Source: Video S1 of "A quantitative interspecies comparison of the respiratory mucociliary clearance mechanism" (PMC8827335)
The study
The authors use high-speed video reflection microscopy on freshly excised, unwashed tracheas from four mammals and two birds to measure ciliary beat frequency, metachronal waves (coordinated ciliary activity) and mucus transport.

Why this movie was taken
It is one of four example recordings; the printed label says cow. A piece of the anterior wall of the central trachea was kept at about 30 °C and over 95% humidity. Single grey-scale panel, epi-illuminated, 10x objective; the image was dynamically filtered and slightly contrast enhanced. Grey levels report light reflected at the air-mucus interface, so shape changes of the mucus surface are seen, not individual cilia. Puffball spores (about 3.5 µm) were blown on as tracers; other debris may also be present. The cranial (larynx) end is up. Recordings were mostly at 500 frames per second; the movie's own frame interval is not stated. The printed clock starts at 0.000 s; label and scale bar are absent from the last frame. Scale bar 100 µm; the paper gives the field as 456 x 456 µm.

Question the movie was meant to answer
How does the mucus surface change over time, and do particles on it move, and if so in what direction and how fast?

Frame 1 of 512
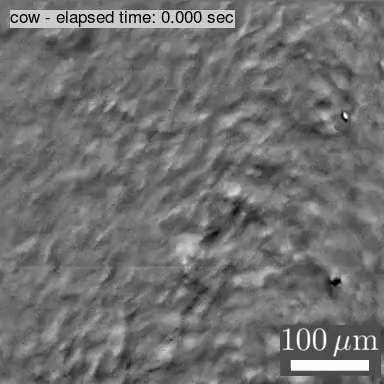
The cow's tracheal lining is a mucociliary escalator. Ciliated cells carry dense tufts of motile cilia, where dynein motors slide microtubules using ATP, while goblet cells and submucosal glands supply mucus. In mammalian airways generally, cilia sweep through a thin, watery periciliary layer. Their tips push the overlying mucus during the effective stroke, and they bend back lower during recovery. Neighbouring cilia beat slightly out of phase, forming metachronal waves that keep propulsion nearly continuous and normally carry trapped particles toward the larynx.

This freshly excised, unwashed tissue keeps its native mucus, and warmth and humidity should sustain beating and limit drying. The recording will test whether ciliary activity ripples the mucus surface and whether that activity actually transports particles.

At time zero, the mucus is finely corrugated, with many short ridges running obliquely to the tracheal axis, clearest over the left and central tissue. They are probably imprints of coordinated ciliary activity, though static mucus strands or uneven epithelium could look similar. Two compact particles, one bright and one dark, rest on or in the mucus. Both seem larger than a single spore, so they may be clumps or debris. One frame cannot establish beating, wave direction or transport; particle displacement against the changing ripples will.

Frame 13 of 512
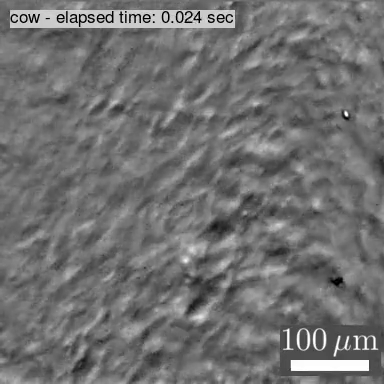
The mucus surface is actively reshaping, which weakens the earlier idea that the ridges are only static strands. In 0.024 s many small ridges and hollows change form or reflectance while the oblique grain persists. In the cranial left tissue, a group of bright ridges gives way to two darker hollows, and the pale central patch shrinks as neighbouring dark relief changes shape. Cilia beneath are probably pushing and releasing the mucus in locally coordinated phases, tilting its surface, though the dynamic filter may exaggerate some contrast changes.

At typical mammalian beat rates, roughly 5-20 Hz, this interval covers only part of a cycle, so neither frequency nor wave direction can be read yet.

Both particles shift only about 2-3 µm, the bright one mainly cranially and the dark one mainly sideways. Such small, differing displacements could be slow transport or to-and-fro motion within a stroke, so the surface relief is clearly changing before net clearance can be established.

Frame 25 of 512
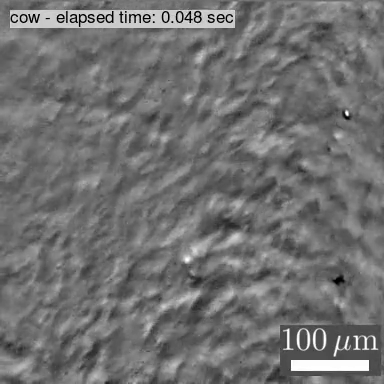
The mucus surface keeps being remodelled much faster than material travels along it, as expected if cilia deform the layer from below. Around the bright spot in the lower central tissue, the hollow on its cranial side shrinks and shifts several micrometres obliquely, while a pale oblique ridge beside it lengthens. On the caudal side, another ridge builds within about 0.012 s and persists as the neighbouring hollow narrows. These changes develop smoothly over successive 2 ms steps, so they are not just flicker.

The bright spot, possibly a tracer or a mucus feature, moves only about 2 µm. The ripples are therefore probably changing patterns of surface slope passing through mucus that largely stays in place, with neighbouring ciliary patches at different phases.

The bright particle shifts about 1 µm and the dark one 2-3 µm, and both go sideways and cranially in similar measure, as the spot does. This is a first hint of a shared oblique course, but 0.048 s shows no clear full beat cycle, so the three could still be riding the same part of a stroke and net clearance remains unproven.

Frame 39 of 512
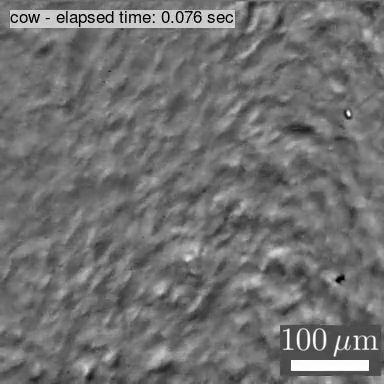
The cilia are probably pushing and releasing the mucus in separate local phases, because relief appears in some places while it fades in others. Beside the dark particle, a pale crest and a dark hollow strengthen together over roughly 0.01 s, as expected if one patch of mucus tilts in opposite directions on either side of a bump. The pair then broadens into an arch and shifts several micrometres. A second hollow appears caudal to the bright particle at about 0.066 s and deepens, while the hollow beside the central bright spot flattens.

The ridges near the particles now form arcs that join the oblique grain, so ciliary wavefronts may change orientation across the epithelium, although mucus strands could also bend the pattern.

The markers disagree too. Both particles shift about 2 µm with a shared sideways component, but the dark one also moves cranially while the bright one slips back caudally by about half a micrometre, and the central spot nearly stands still. The mucus around them is probably at different points of the stroke, so common drift and beat oscillation cannot yet be separated.

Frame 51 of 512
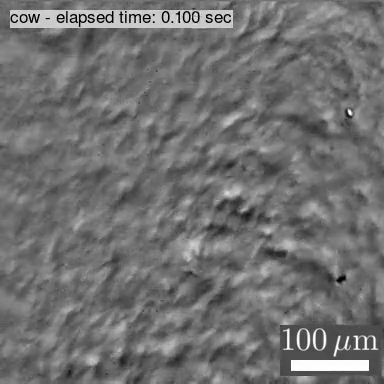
The ciliary patches near the dark particle seem to be handing their push on to neighbouring tissue: the mucus relief there advances cranially instead of only brightening or fading in place. Beside this particle, the rounded hollow flattens by about 0.088 s, then sharpens into a narrow trough roughly 15-20 µm farther cranially and joins a curved band reaching the particle. The fading crest ahead of it shifts in the same general direction. This could be a passing metachronal wavefront, at about 0.8 mm/s, but the hollow changes shape so much that a new one may have formed.

The hollow near the bright particle likewise stretches into an arc, supporting locally curved wavefronts, while central hollows deepen, so patches remain out of phase.

The markers shift only 1-2 µm, far less than the relief. The bright particle now goes cranially as much as sideways, while the dark one moves only sideways and from about 0.088 s begins to slip back caudally. The central bright spot blurs into a pale patch but keeps a traceable core that advances about 1 µm, so it may be embedded in the mucus and softened by the changing slope around it. A slow swing within one beat still cannot be excluded.

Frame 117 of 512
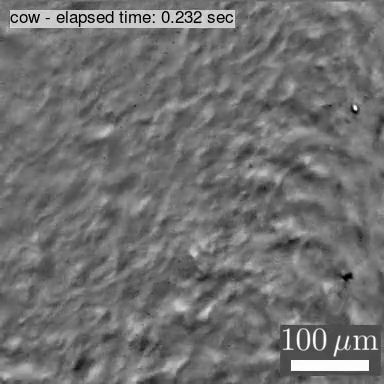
The cilia are now probably carrying the mucus along as a sheet. Since 0.100 s both particles have moved about 8-9 µm obliquely, partly cranially and partly sideways, or roughly 60-70 µm/s, and the central spot has drifted with them and become more compact again, so it may be a feature embedded in the mucus and a usable marker. Advance of all three on a shared course makes a simple swing within one beat less likely.

A swing does ride on top of the drift. The dark particle slips back caudally by about 1 µm until 0.124 s, surges forward, then slips back again between about 0.18 and 0.226 s, while the bright one moves more evenly. These two backslides start about 0.09 s apart, as if the mucus recoils once in each beat while the cilia recover.

Meanwhile the waves keep rebuilding. The curved trough reaching the dark particle fades and re-forms near 0.19 s, and the central cluster of hollows returns around 0.20 s. Relief and particle thus share a recurrence of about 0.1 s, which points to beating near 10 Hz. The oblique grain persists, so regional coordination holds while each wave comes and goes.

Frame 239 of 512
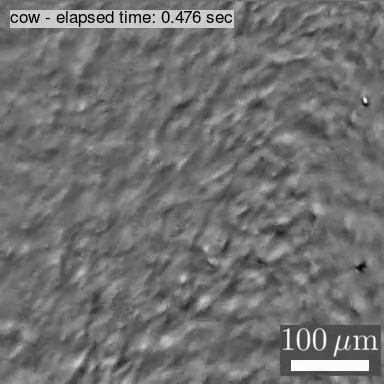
The mucus is now being carried as a coherent layer. Over 0.244 s, roughly two and a half beats, the bright particle and the central spot each advance about 15 µm and the dark particle about 20 µm, giving roughly 60-90 µm/s. This cumulative displacement makes a swing within one beat very unlikely as the whole explanation. All three move more sideways than cranially, so ciliary thrust here is probably angled to the tracheal axis, although tissue mounting could contribute.

The dark particle advances by surge and recoil. It slips back caudally by 1-1.5 µm at about 0.28-0.32 s and again at 0.38-0.42 s, one beat apart, and moves forward in between. The beat phase therefore explains part of its longer path: this interval opens near the end of a recoil and closes late in a forward surge. The bright particle recoils less, so the mucus linkage or ciliary push probably differs between sites.

A small curved strand beside the central spot drifts with it, supporting the view that both are embedded in mucus. Nearby, a hollow advances cranially and sideways about 25 µm in 0.04 s, several times faster than the mucus, as expected of a passing metachronal wave. Another hollow-and-crest pair fades and re-forms about 0.1 s later, in step with the dark particle's recoils.

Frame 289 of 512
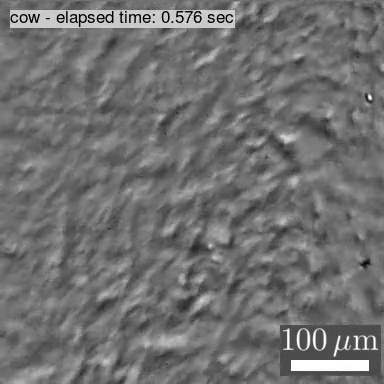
The escalator keeps running at about its earlier pace. In 0.1 s, one full beat, the bright and dark particles and the central spot advance roughly 6-8 µm each, or 60-75 µm/s. All three again move more sideways than cranially, 50-60° off the tracheal axis, so the thrust keeps a steady oblique direction once a whole beat is averaged. The dark particle slips back slightly until about 0.52 s and then makes most of its progress, its usual recoil and surge, while the bright one moves more evenly.

A hollow-and-crest pair caudal to the central spot disappears, is replaced by relief of the opposite sign half a beat later, and returns in almost the same place 0.1 s later. The underlying cilia have probably come back to the same phase, and the reversal midway argues against a shorter period, which supports roughly 10 Hz. The curved strand by the spot moves with the mucus while the trough along it deepens and then fades, so material and wave are separate. The ridges still bend from the oblique grain into arcs near the particles, consistent with lasting regional differences in wave orientation.

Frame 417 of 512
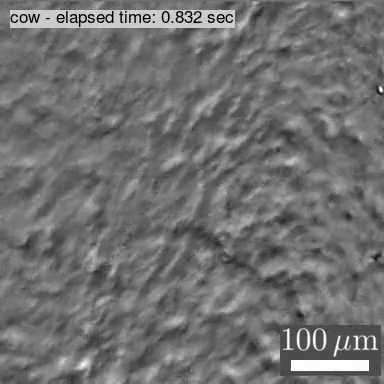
The escalator has kept its pace through a further 0.256 s of beating. The bright particle, the dark one and the mucus strand beside the central spot each advance about 16-18 µm (roughly 60-70 µm/s) on nearly the same oblique course, 54-61° off the tracheal axis. Transport is therefore sustained, not a brief surge, and its direction is shared across the tissue. The dark particle slips back about 1 µm three times, beginning near 0.59, 0.67 and 0.79 s, and surges forward between. Advance by surge and recoil at the beat rhythm is what a viscoelastic mucus layer would probably show when cilia push it and then recover.

The ciliary waves still rebuild far faster than the mucus moves. A deep hollow beside the spot peaks near 0.77-0.78 s, then thins. By 0.832 s a long trough runs through the spot across the oblique grain, probably because neighbouring wave segments briefly lined up. Caudal to it, an arched trough fades and another appears about half a beat later, but roughly 15 µm away and where the earlier relief has reversed, so it is probably the next wave and not a repeat. The tissue here still recurs at about 0.1 s, consistent with roughly 10 Hz.

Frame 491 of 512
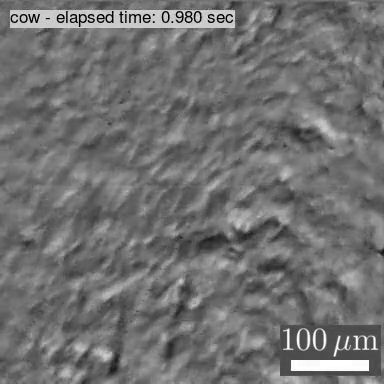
The cilia now repeat their pattern with a clear rhythm while the mucus keeps moving. Caudal to the curved strand, furrows and ridges seen at 0.880 s vanish by about 0.93 s, when the relief is roughly reversed, and return in nearly the same arrangement at 0.980 s. The hollow beside the strand also thins by 0.942 s, then returns with a second trough across from it. Several sites matching after 0.1 s agree with a beat near 10 Hz. The return is imperfect, as expected if patches keep slightly different phases.

Transport also continues: the dark particle advances at least 8 µm in 0.148 s before the field edge cuts it off, and the strand about 9-11 µm, or roughly 60-75 µm/s. Both still move sideways and cranially, so the oblique course holds. The bright particle has been carried out of view. At this pace each beat moves mucus only about 6-7 µm, so clearance is the sum of many small pushes.

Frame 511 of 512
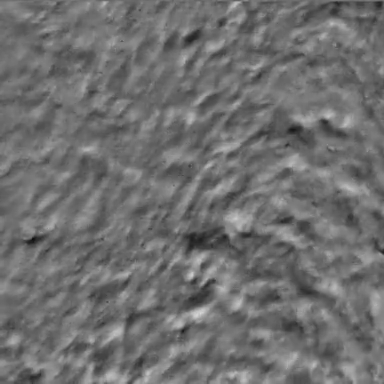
The ciliary wave pattern moves on through part of one beat, while the mucus itself barely travels. A hollow caudal to the central spot sharpens into an arch by about 1.00 s and advances cranially and sideways about 20 µm in roughly 0.026 s, then thins and nearly vanishes. It runs at 0.6-0.8 mm/s, about ten times the mucus speed, but it is one of the faster features: the relief as a whole shifts the same oblique way at nearer 0.3 mm/s, still several times faster than the mucus.

The pattern thus travels along the transport direction, which might mean waves running with the effective stroke. However, the motion is also along the oblique grain and the strokes themselves are hidden, so wave type stays open. Elsewhere hollows deepen or fade nearly in place, so patches remain out of phase.

This interval, under half a beat, is too short to remeasure transport, and the dark particle is at the field edge. Across the recording, clearance of about 60-70 µm/s (roughly 4 mm/min) runs obliquely toward the larynx.

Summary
Ciliated epithelial cells drive the mucus from below with dynein-powered strokes. Patches at different phases deform the mucus surface while repeated pushes carry the whole layer along. The cilia are hidden, so their activity is inferred from the relief.

In the first 0.1 s, hollows and crests reshaped within hundredths of a second, but the particles moved only micrometres. By 0.232 s both particles and the central spot had drifted together, and by about 0.48 s a swing within one beat could not explain the displacement. Transport then continued at 60-70 µm/s. The dark particle advanced by surge and recoil, slipping back caudally by about 1-1.5 µm once per beat; the bright one swung less and roughly out of phase with it. The bright particle left the view at about 0.92 s, and relief was still changing at about 1.02 s.

The beat estimate is firm: most of the field pulses at about 10-10.5 Hz, the relief reverses after half that period and returns at the same tissue sites after about 0.096 s, and the dark particle swings at 10 Hz. Mucus streaks drift slowly through these sites. The pulsing is therefore anchored to the epithelium, and each beat advances the mucus about 6-7 µm.

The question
The movie answers the question clearly for particle movement and partly for wave behaviour. The mucus surface changes rhythmically, and particles move with it. Between frames 1 and 417 (0.832 s), the bright and dark particles travel about 52 and 57 µm, or 63-69 µm/s, obliquely toward the larynx and toward the right-hand side of the view. Their cranial component is about 35-38 µm/s. The printed scale bar implies a field about 8% wider than the paper gives, so 60-75 µm/s is a safer range. Frames 117, 239 and 289 confirm sustained drift. The beating relief also travels, on average 53-56° off the axis and so nearly parallel to the particles, at roughly 0.3-0.5 mm/s, about five to seven times the mucus speed; single hollows reach 0.6-0.8 mm/s. Hollows change shape, so wave speed stays approximate. Only two particles were tracked, for one second.

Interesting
1. Transport runs about 54-57° off the tracheal axis. A published account of this study reports that mammalian transport deviates from the long axis along a left-handed helix (PMC12929315). Cranial and rightward motion seen from the luminal side fits that handedness, if the image is not mirrored. Mounting or cut edges could still contribute in this piece. Mapping tracers across intact and opened tracheas, then staining basal feet for ciliary polarity, would test this.

2. Away from the right-hand edge, the beating ridges lie at about 50-62° off the axis, close to both the transport and the direction in which the pattern travels. This is odd, because in airway cultures imaged this way the correlated relief is typically elongated across the wave direction (PMC13672628). Two crossing wave trains, or mucus strands aligned by flow and shaken from below, could produce it. Confidence in the alignment is moderate and in the cause low. Side-view imaging of cilia under the same mucus, before and after gently removing the strands, could decide.

3. At one site beside the central spot, pulsing falls slightly and then rises to about twice its mid-recording strength after about 0.55-0.7 s, as the drifting spot and strand move on, while the whole field stays steady. Local mucus thickness or stiffness may control how strongly cilia show at the surface, although changing ciliary coordination is possible. Confidence is low to moderate. Optical coherence tomography and microrheology at the same site, with ciliary imaging, would test it.

